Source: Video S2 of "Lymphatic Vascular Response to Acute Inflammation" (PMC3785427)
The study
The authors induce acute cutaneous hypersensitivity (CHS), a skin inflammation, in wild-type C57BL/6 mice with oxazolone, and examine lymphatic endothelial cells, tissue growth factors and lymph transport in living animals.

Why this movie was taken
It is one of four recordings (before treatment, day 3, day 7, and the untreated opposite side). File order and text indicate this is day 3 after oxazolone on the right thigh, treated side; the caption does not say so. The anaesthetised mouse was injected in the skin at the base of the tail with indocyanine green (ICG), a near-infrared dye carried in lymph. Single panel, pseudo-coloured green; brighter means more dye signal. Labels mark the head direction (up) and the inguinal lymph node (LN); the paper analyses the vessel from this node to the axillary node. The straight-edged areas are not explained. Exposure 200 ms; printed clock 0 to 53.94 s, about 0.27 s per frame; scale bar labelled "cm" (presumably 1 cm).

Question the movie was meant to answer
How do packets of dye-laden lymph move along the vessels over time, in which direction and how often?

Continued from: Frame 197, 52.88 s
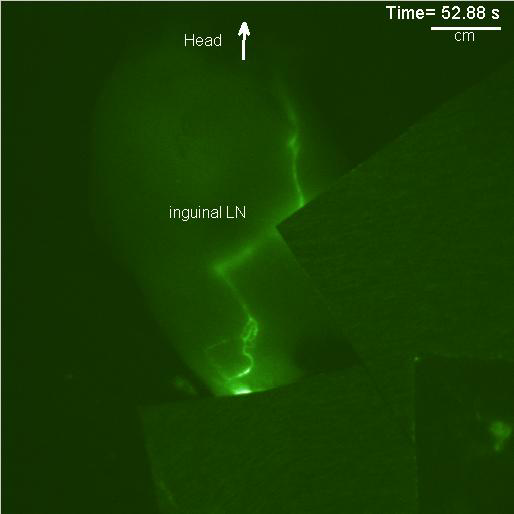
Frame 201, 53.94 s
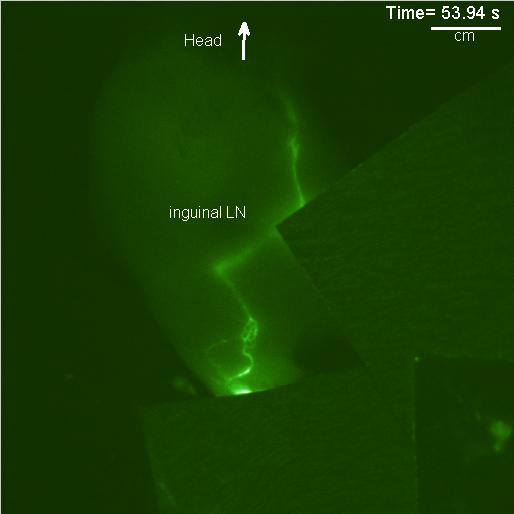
The flank segment starts to relax and refill after its sixth stroke. A brief blur at 53.15 s, 2.4 s after the last, is most likely a breath. In the sharp frames around it, the segment becomes stronger just below the bright spot while its lower end stays thin. Beyond the spot the nearest part dims, but the farther part keeps its dye and shows as a separate patch. This is the clearest sign here of delivered lymph lying headward of the spot instead of falling back, although some backflow may still help the refill.

The hazy stretch dims in its middle from about 53 s while the bend brightens, as it did near 17 s. It is probably beginning another contraction that displaces some lymph to the bend, so it need not be feeding the flank refill.

The recording ends with six strokes by the flank segment, about seven per minute, against roughly 27 breaths per minute; strokes begin at varying points in the breathing cycle. The collector has pumped three times, the second weakly, at intervals of about 20 and 24 s. Neighbouring segments therefore pump at different rates. Whether inflammation changed this rhythm needs comparison with the pre-treatment and opposite-side vessels.

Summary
Lymphatic capillaries in the tail-base skin take up ICG with tissue fluid, and collecting vessels carry it to the inguinal node, probably hidden under a cover between the hazy stretch and the flank vessel, and on toward the axillary node. From other work, lymphatic muscle squeezes valved segments in turn. The route is already filled at 0 s, when the flank segment seems to be ending a stroke. The collector between the tail-base mesh and the bend empties headward at 2–6.5 s, refills slowly from the mesh, makes a weaker stroke at 22–24 s that refills its bend end, and empties again at 46–49.5 s. The hazy stretch empties once clearly, at 17–18.5 s, with some dye displaced to the bend, and may begin again at 53 s. The flank segment makes six strokes, near 7.3, 16.1, 25.0, 32.7, 41.8 and 50.8 s. Each time it narrows while the fixed bright spot, probably a valve region, and the stretch beyond it gain dye; it then refills, starting next to the spot. Brief blurs every 2.2 s are most likely breaths that move the chest wall, as at 13.56 s.

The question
Lymph moves headward in pulses. The flank segment pumps every 8.7 s on average, about seven times per minute, with intervals of 7.7–9.1 s. The collector pumps three times, 20 and 24 s apart, and its emptying wave runs headward at about 2 mm/s if the bar is 1 cm. At 24.89–26.60 s the flank segment thins while the stretch beyond the spot fills, and the other strokes look similar. What happens next is less certain: after the third and fourth strokes the stretch beyond fades from its far end toward the spot, so some backflow is possible, whereas after the sixth the farther dye stays. No single packet can be followed from node to node, because the route is partly covered and partly hazy. The movie alone cannot show an effect of inflammation.

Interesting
First, the flank segment's squeeze often starts next to the bright spot and spreads tailward, at about 4 mm/s in the first and fourth strokes, against the flow it drives, while the collector's runs headward. In the recording that file order suggests is pre-treatment, dye packets run headward along the vessel near the node at about 3–5 mm/s, roughly every 6.5 s. Isolated rat collectors favour waves against the flow when the end pressures are equal (PMC12148206), so this need not be abnormal; inflammation, a different pacemaker site or altered pressure are guesses. The direction is clear here, the cause is not, and one recording of each kind proves little. Repeated recordings of the same vessel with pressure measured at each end would test it.

Second, the flank segment pumps two to three times as often as the collector. The node between them may act as a reservoir that uncouples inflow from outflow, or each segment may have its own pacemaker. I am fairly sure of the difference, unsure of the reason. The headward end of the mesh dims just before each collector stroke, so a pacemaker may sit near there. Longer recordings with the node uncovered, and calcium imaging of lymphatic muscle, would help.

Third, the stroke interval is close to four breaths, yet strokes begin at scattered points in the breathing cycle, and the fourth and fifth begin before the nearest breath. Breathing therefore looks unlikely to trigger them, but six strokes are too few to exclude a weak influence. Changing ventilation rate while recording the vessel would test it.

